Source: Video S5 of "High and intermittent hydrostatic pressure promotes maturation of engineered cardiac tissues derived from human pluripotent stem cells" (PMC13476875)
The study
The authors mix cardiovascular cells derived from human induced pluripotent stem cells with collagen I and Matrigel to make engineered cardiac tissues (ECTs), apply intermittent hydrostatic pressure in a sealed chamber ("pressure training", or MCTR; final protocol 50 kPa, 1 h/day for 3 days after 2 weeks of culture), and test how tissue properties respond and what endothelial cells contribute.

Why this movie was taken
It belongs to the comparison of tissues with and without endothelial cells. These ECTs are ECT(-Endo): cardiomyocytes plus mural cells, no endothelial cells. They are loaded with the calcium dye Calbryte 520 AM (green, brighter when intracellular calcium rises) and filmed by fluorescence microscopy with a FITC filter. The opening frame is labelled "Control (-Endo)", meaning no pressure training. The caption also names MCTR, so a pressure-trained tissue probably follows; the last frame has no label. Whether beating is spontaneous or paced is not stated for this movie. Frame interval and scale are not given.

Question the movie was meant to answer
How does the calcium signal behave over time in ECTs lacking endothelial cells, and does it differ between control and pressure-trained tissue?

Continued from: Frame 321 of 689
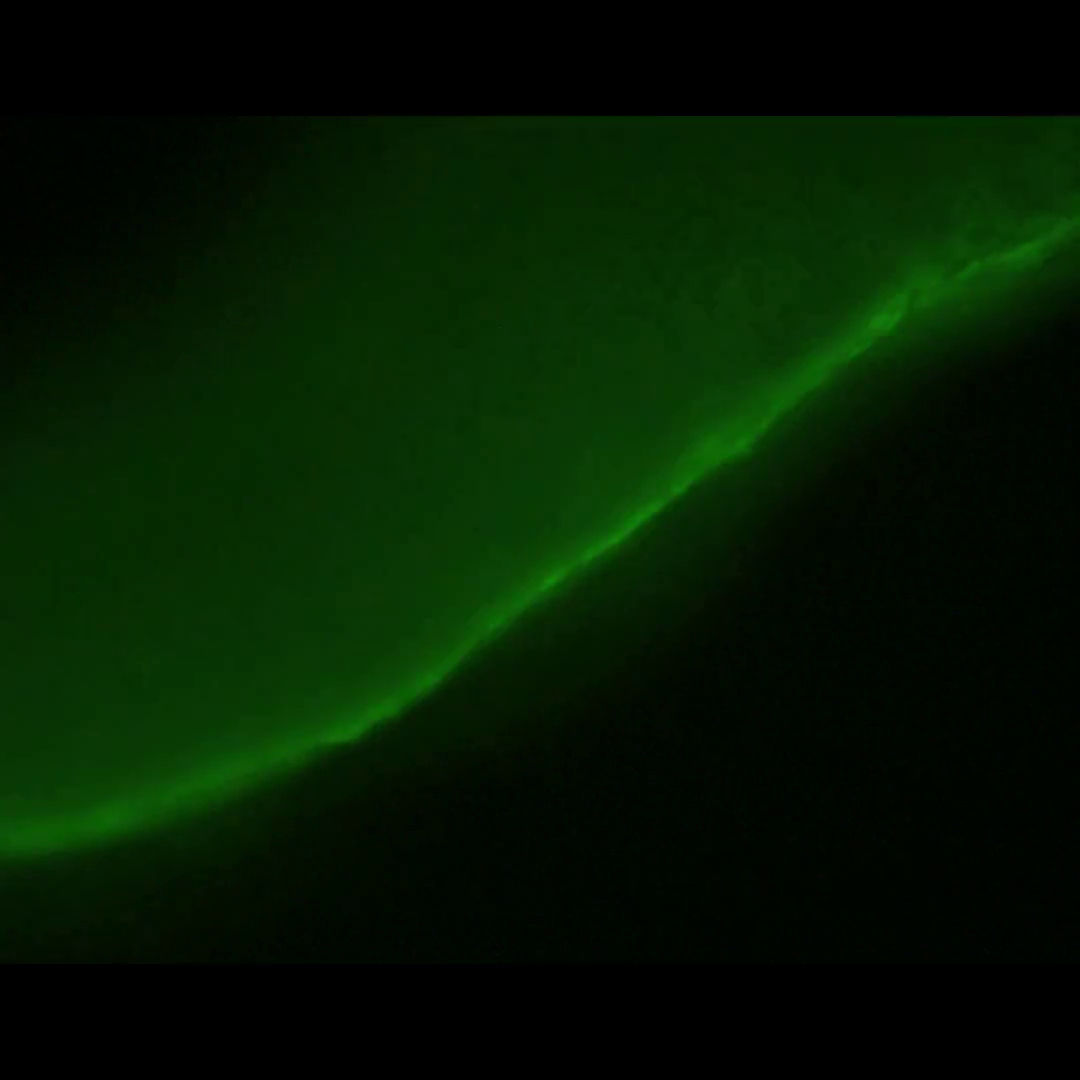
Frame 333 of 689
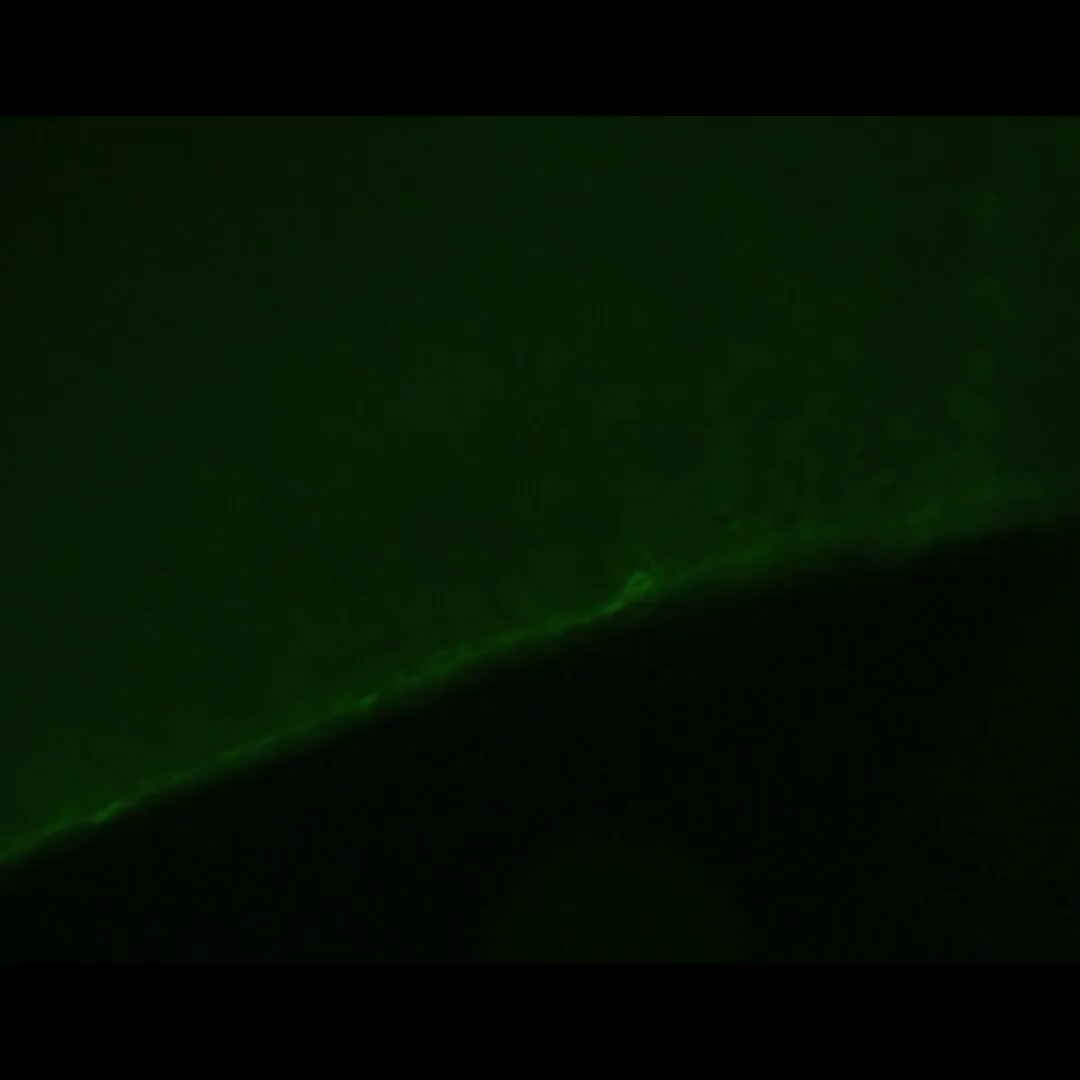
The untreated cardiomyocytes clear calcium from their last recorded transient, and then a different tissue takes their place. Calbryte loses most of its rise between frames 321 and 323 and reaches its usual low by 329 to 331, with body and margin dimming together. The cells therefore complete their return to diastole before the film cuts away, as after earlier beats, with SERCA and the exchanger probably doing the clearing.

By 333 the margin has a new contour with a small rounded cell or cluster on it, so this is another tissue or field, not contraction. It is probably the pressure-trained ECT(-Endo), although no label is visible. Its dim signal and crisp edge could mean diastole, but weaker dye loading, depth or exposure would look the same. Absolute brightness therefore cannot show that pressure changed resting calcium; the useful comparison will be transient timing, relative amplitude and synchrony within each tissue.

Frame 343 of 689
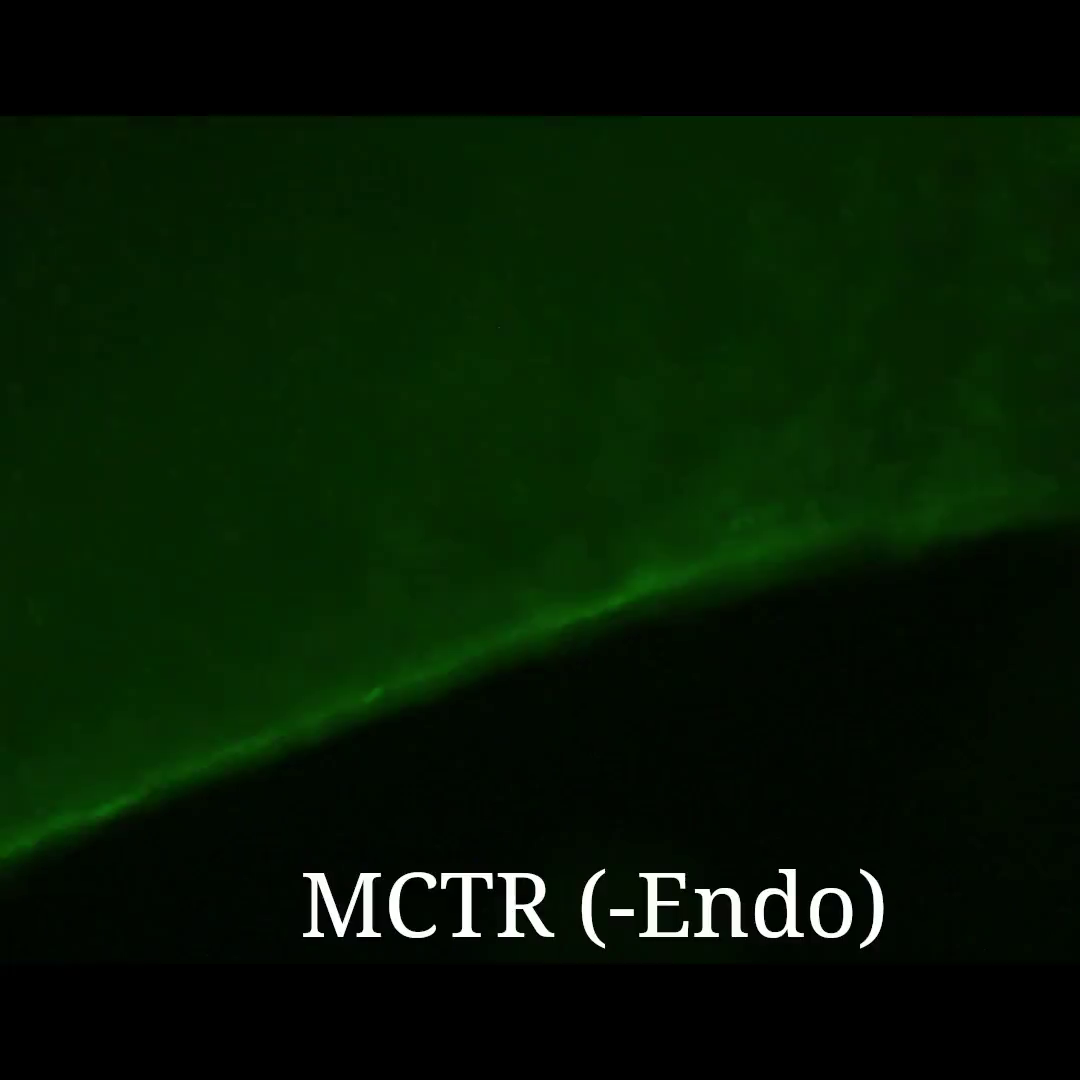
The pressure-trained cardiomyocytes leave diastole and fire a tissue-wide calcium transient, so this tissue is also excitable and probably coupled without endothelial cells. The label now confirms it as MCTR (-Endo). Calbryte is low through frame 341, then is sharply higher in body and margin together at 343. This supports reading the dim signal at 333 as diastole, although its absolute level still cannot be compared with the control.

The same still image appears to be held from 333 to 341, so neither the length of that rest nor the speed of this rise can be read from it. The change falls between two recorded images, as expected when L-type calcium entry triggers near-synchronous ryanodine receptor release, but the control also rose mostly within one image step, so no difference in release speed is shown. The signal is raised by a similar proportion across almost all of the visible tissue, with no wavefront, and the peak may still be ahead.

As calcium rises, the margin shifts slightly inward and the rounded cell or cluster on it loses its outline. Contraction is probably pulling it out of focus, but such local movement cannot explain brightening throughout the tissue.

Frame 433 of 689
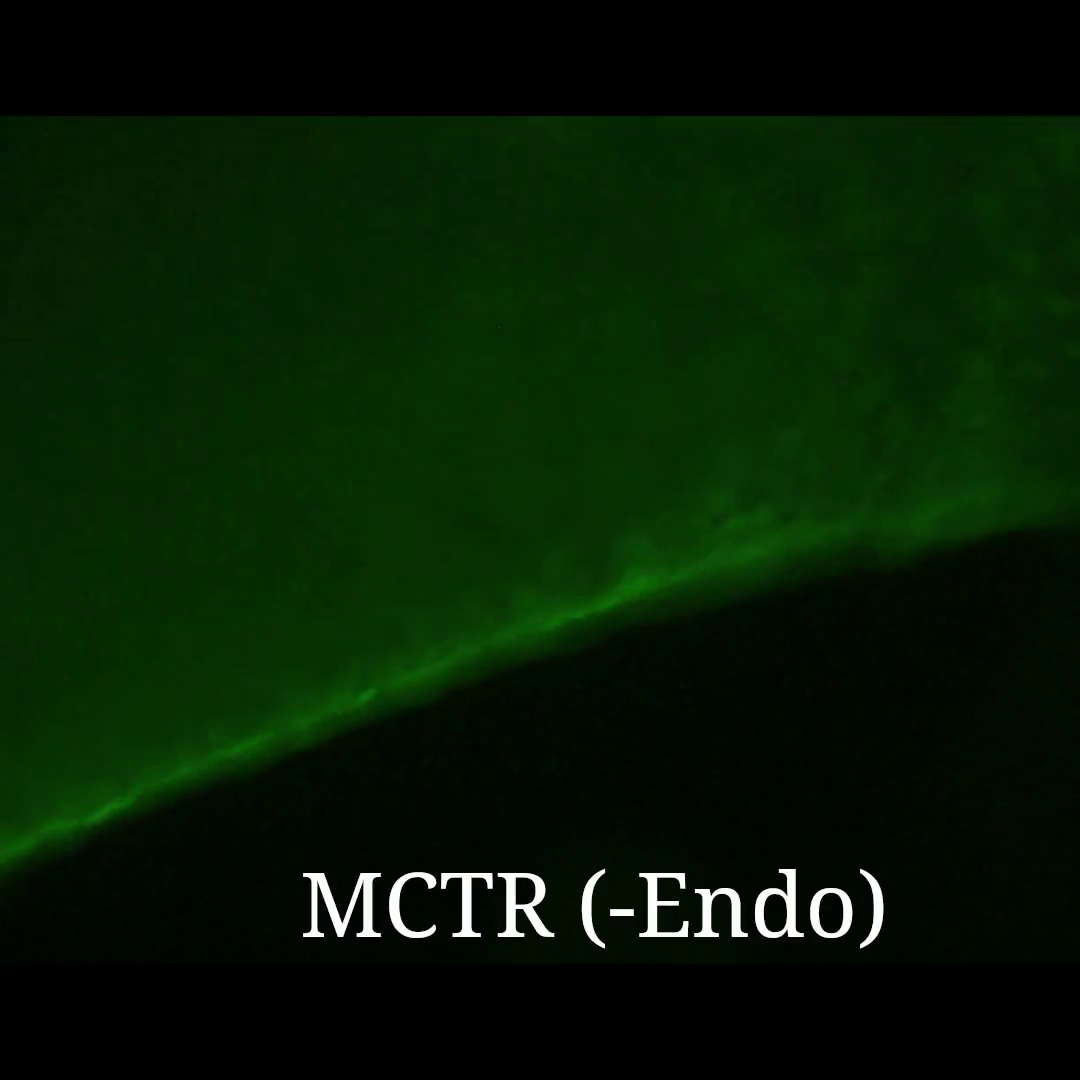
The pressure-trained cardiomyocytes keep cycling calcium between release and diastole, more slowly than the control. The transient begun at 343 peaks at 349 to 351, is already falling at 353 to 357, and decays to a low by 369. It is followed by a long rest and by new rises at 389 and 423, peaking at 393 to 397 and 427 to 431; at 433 calcium is falling again. Body and margin change together, which supports gap-junction coupling across the tissue.

The beats are 46 and 34 frames apart, about 40 on average, against 24 to 25 in the control. No beat is hidden between them. Each transient steps up through a half-height image to its peak, then takes roughly 16 to 20 frames to settle, longer than the 8 to 12 of the control. Slower SERCA and exchanger clearance or a longer action potential are possible, but so are a slower beat with more time to decay, tissue-to-tissue variation or a different playback rate, so a pressure effect cannot be claimed.

The rounded cell or cluster on the margin regains its outline at the lows and blurs when calcium is raised, strengthening the link to contraction and relaxation.

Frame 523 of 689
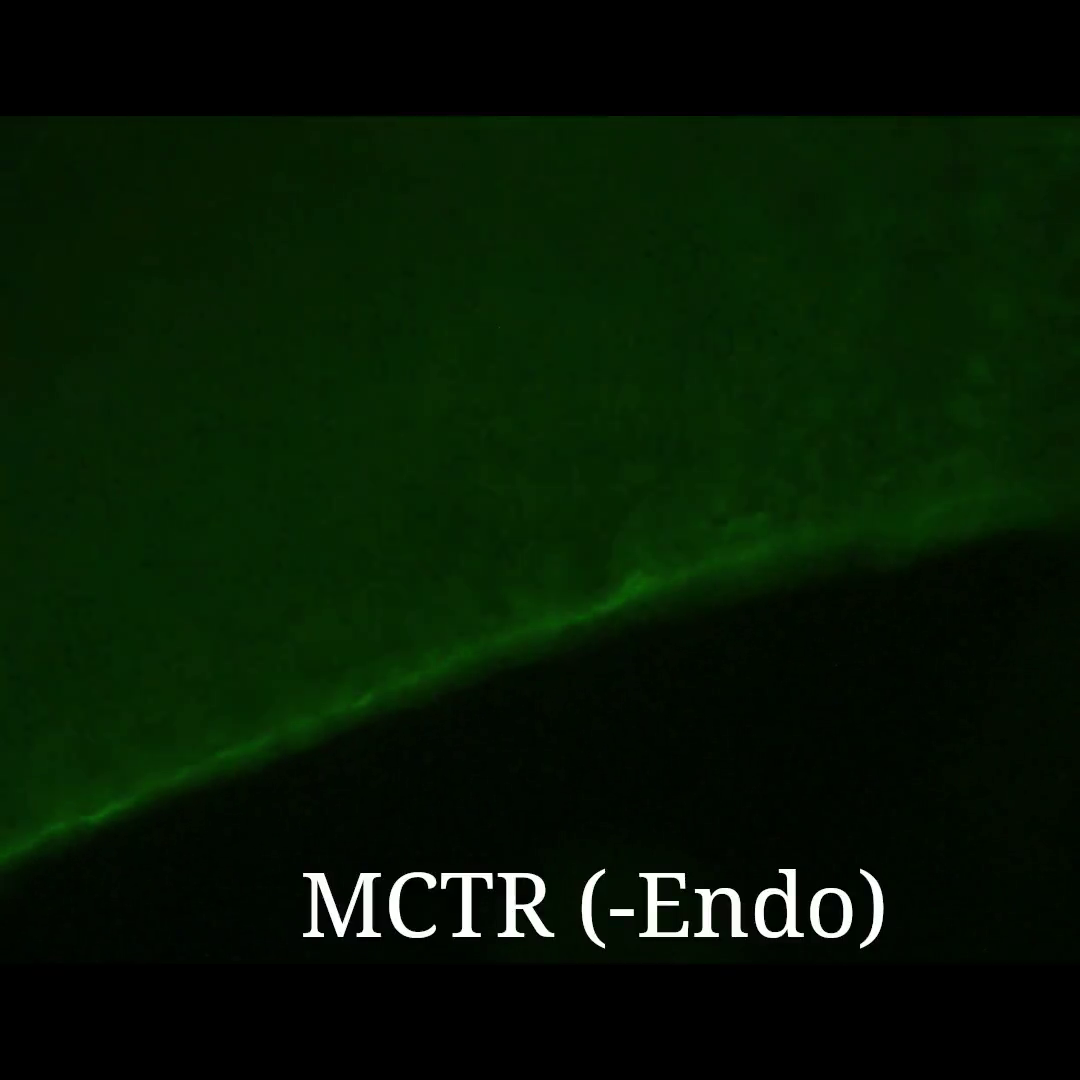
The pressure-trained cardiomyocytes complete two more tissue-wide transients and are now partway down from the second. Calcium falls from 433 to a low by 447, rises at 467 to a peak at 473 to 475, is low again by 487, and after a first small step at 503 is high from 507 to 515; at 523 it is still falling. The lows return to about the same level each time, which suggests SERCA and the exchanger keep pace with release, with no progressive overload. Body and margin still change together, consistent with good coupling.

The rises at 423, 467 and 503 to 507 keep the beat at about 40 frames, and every image follows the course of a single transient and its decay, so the slower rhythm is not produced by missed beats. Each fall is quick at first, then tails off over several images before calcium is fully low. One tissue with unknown pacing cannot show that pressure caused this.

The rounded cell or cluster is distinct at the lows (447 to 463, 493 to 501), merges into the margin at the peaks, and partly reappears now. This fits contraction with each transient and relaxation as calcium falls.

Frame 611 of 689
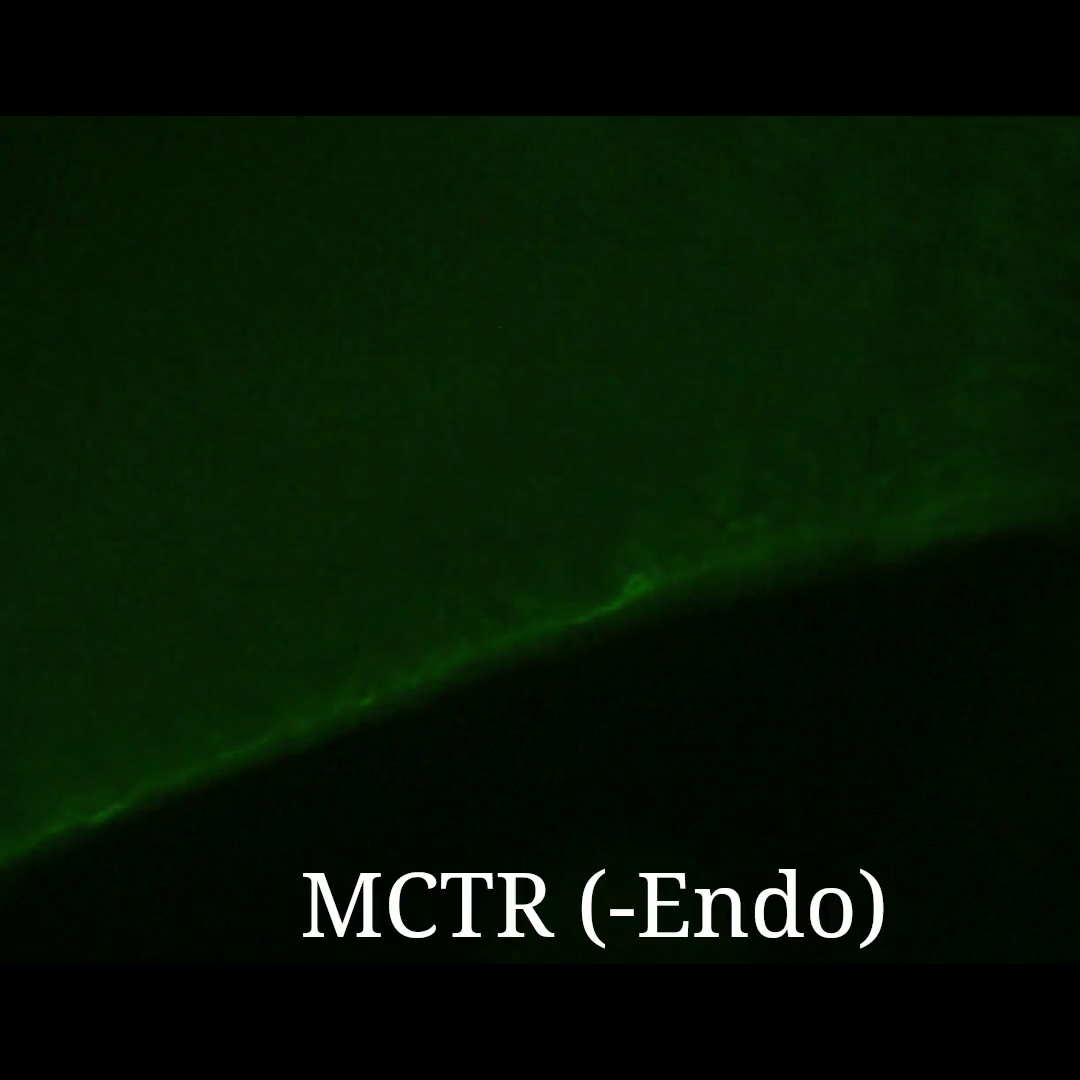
The pressure-trained cardiomyocytes complete two more tissue-wide transients at their slower rhythm. Calbryte is low by 527, rises at 541 to a peak at 547 to 549, is low from 567 through 585, and rises again at 591; by 611 it is nearly back to its low. The first beat keeps the 40-frame spacing. The second comes about 44 to 50 frames after it, is smaller, and is already falling at 597.

That weaker beat need not mean weaker release. The margin looks strongly contracted throughout 591 to 595, and the true peak could have fallen between images. The late start is also only about 7 frames from a regular 40-frame series, little more than one image step, so missed timing in the recording, pacemaker variability or a weaker release all remain possible. The tail of each transient still lasts longer than in the control, which fits slower clearance, a longer action potential, or simply more time between beats; pressure cannot be credited.

The rounded cell or cluster blurs at the peaks and clears at the lows. At 587 it is already slightly displaced while local calcium is barely above rest, so neighbouring tissue that was excited a little earlier may be pulling on it.

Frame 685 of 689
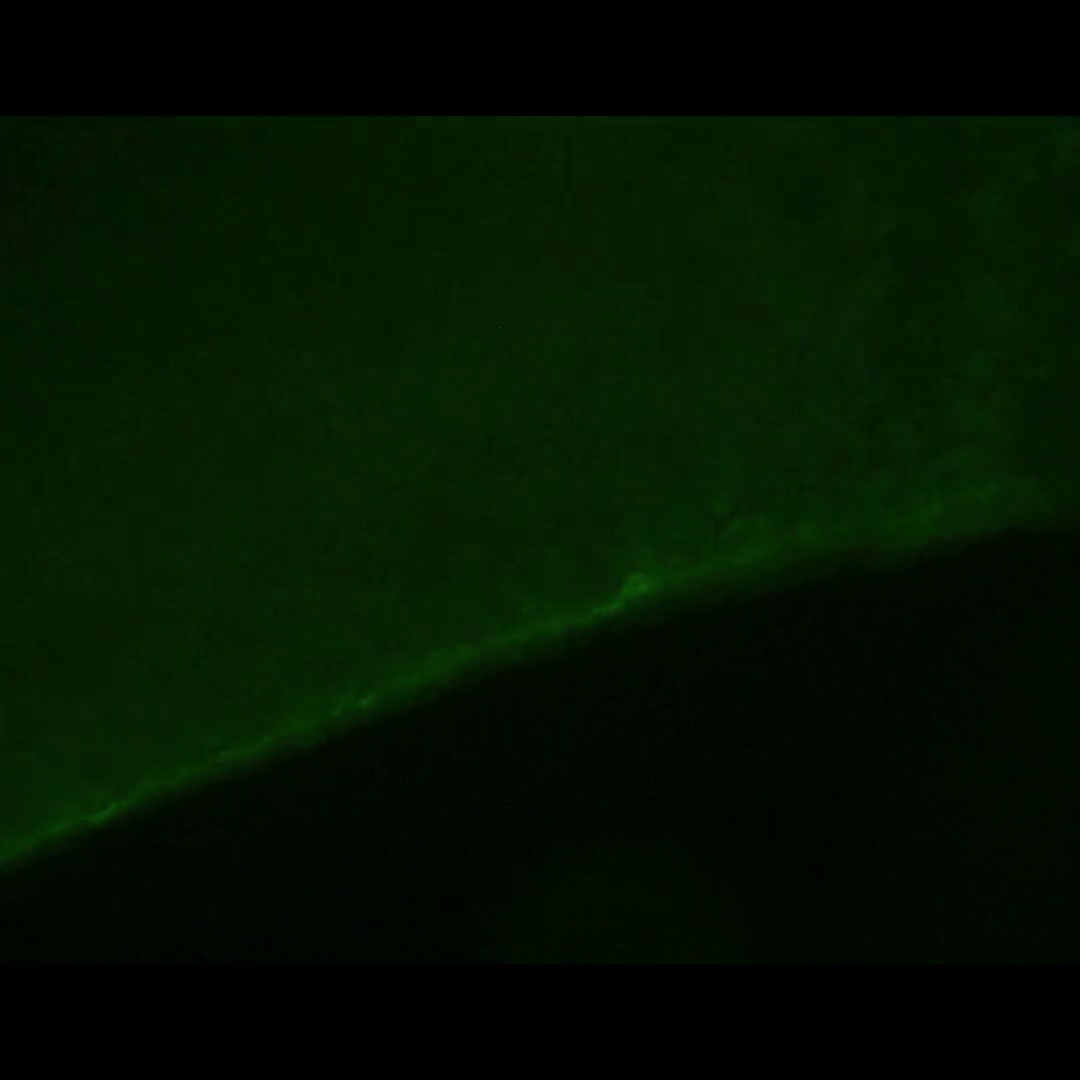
The pressure-trained cardiomyocytes fire two more tissue-wide transients, separated by a long diastole. After a faint first step at 617, calcium is high from 621 to 629, halfway down by 631, near its low by 635, and settles slightly further until 663. It rises again at 665, stays high to 673, and is low at 685. The steep part of each fall takes about as long as in the control, but the slower tail of the first beat runs on for roughly another 10 frames. The slower rhythm therefore comes with both a longer tail and a longer rest between beats.

The beat at 617 to 621 comes only 26 to 30 frames after the previous one, and the next follows 44 to 48 frames later. A late beat, an early one and then a near-normal one bring the series back to its 40-frame grid, so the departures do not accumulate. Independent pacemaker jitter would tend to drift, so uneven image timing or regular pacing with variable capture could also explain it, and irregular spontaneous beating is not shown.

The marginal rounded cell or cluster moves at 617, when calcium has gained only about a tenth of its rise, blurs at both peaks and clears by 685. This is consistent with contraction and relaxation of the tissue around it. Both tissues cycle calcium synchronously without endothelial cells, but one of each cannot establish a pressure effect.

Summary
These tissues couple cardiomyocytes, which beat, with mural cells in a collagen and Matrigel gel. In iPSC-derived cardiomyocytes, L-type calcium entry and sarcoplasmic reticulum release both feed the transient and SERCA refills the store (PMC3069979); the sodium-calcium exchanger also removes calcium, and gap junctions generally spread excitation. Calbryte brightness follows that cycle.

In the untreated tissue (frames 1 to about 331), calcium rose and fell together in body and margin through 13 transients, from 21 to 315, one every 24 to 25 frames (standard deviation about 2). Each rose within one or two recorded images and was mostly cleared within about 8 to 12 frames.

By 333 another tissue had replaced it, labelled MCTR by 343. Its cardiomyocytes fired nine transients, beginning at 343, 389, 423, 467, 503, 541, 591, 617 and 665, about every 40 frames. Most rose in two image steps and settled over 16 to 20 frames. A rounded marginal cell or cluster blurred at peaks and cleared at lows, probably through contraction and relaxation. Neither tissue showed progressive calcium build-up or failing release.

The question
The movie answers the question partly. Cardiomyocytes without endothelial cells cycle calcium repeatedly and synchronously in both tissues. After training the beat is slower (about 40 frames against 24.5) and the decay has a longer tail: on average calcium is below a tenth of its rise about 8 frames after the end of the peak in the control, against about 18 in the trained tissue. This gives no sign of faster calcium removal with training in this pair. A slower beat, a different playback rate or tissue variation could produce the same tail, and a new image only every 4 to 6 frames leaves rise times unresolved. Lower brightness in the trained tissue could reflect dye loading or focus, so amplitude is not compared.

In the companion movie of tissues with endothelial cells (Video S4), the trained tissue differs in the opposite direction: it beats faster than its control (about 31 against 42 frames) with shorter transients (about 12 against 16 frames at half height). That contrast fits a role for endothelial cells in the response to pressure, but with one tissue per condition it cannot establish one. S4 is described as spontaneous beating; pacing is not stated here.

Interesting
1. The trained tissue's intervals vary (roughly 26 to 50 frames), yet the beats stay within about 8 frames of a 40-frame grid, long and short intervals offsetting each other. Uneven image timing, variable capture of a pacing stimulus or pacemaker variability could explain this, and the small beat at 591 may have had its peak missed. Confidence in true irregularity is low. Faster optical mapping of many tissues, spontaneous and at fixed pacing, would test it.

2. The marginal cell or cluster disappears and returns with the calcium cycle (433 against 449; 673 against 685). At 587 and 617 it has already moved while local calcium has gained about a tenth of its rise or less. Neighbours excited earlier, perhaps outside the field, may pull on it before its own release; coarse sampling could also create this order. Confidence is moderate for the coupling and low for the lead. Simultaneous force and calcium imaging at high speed, with and without a myosin inhibitor such as blebbistatin, plus cell-type markers, would test this.

3. No consistent wavefront was resolved in either tissue, suggesting fast conduction or strong coupling. Confidence is high for near-synchrony at this sampling and low for the mechanism. Faster voltage imaging with point stimulation, gap-junction blockers and connexin-43 staining could distinguish coupling from field pacing.

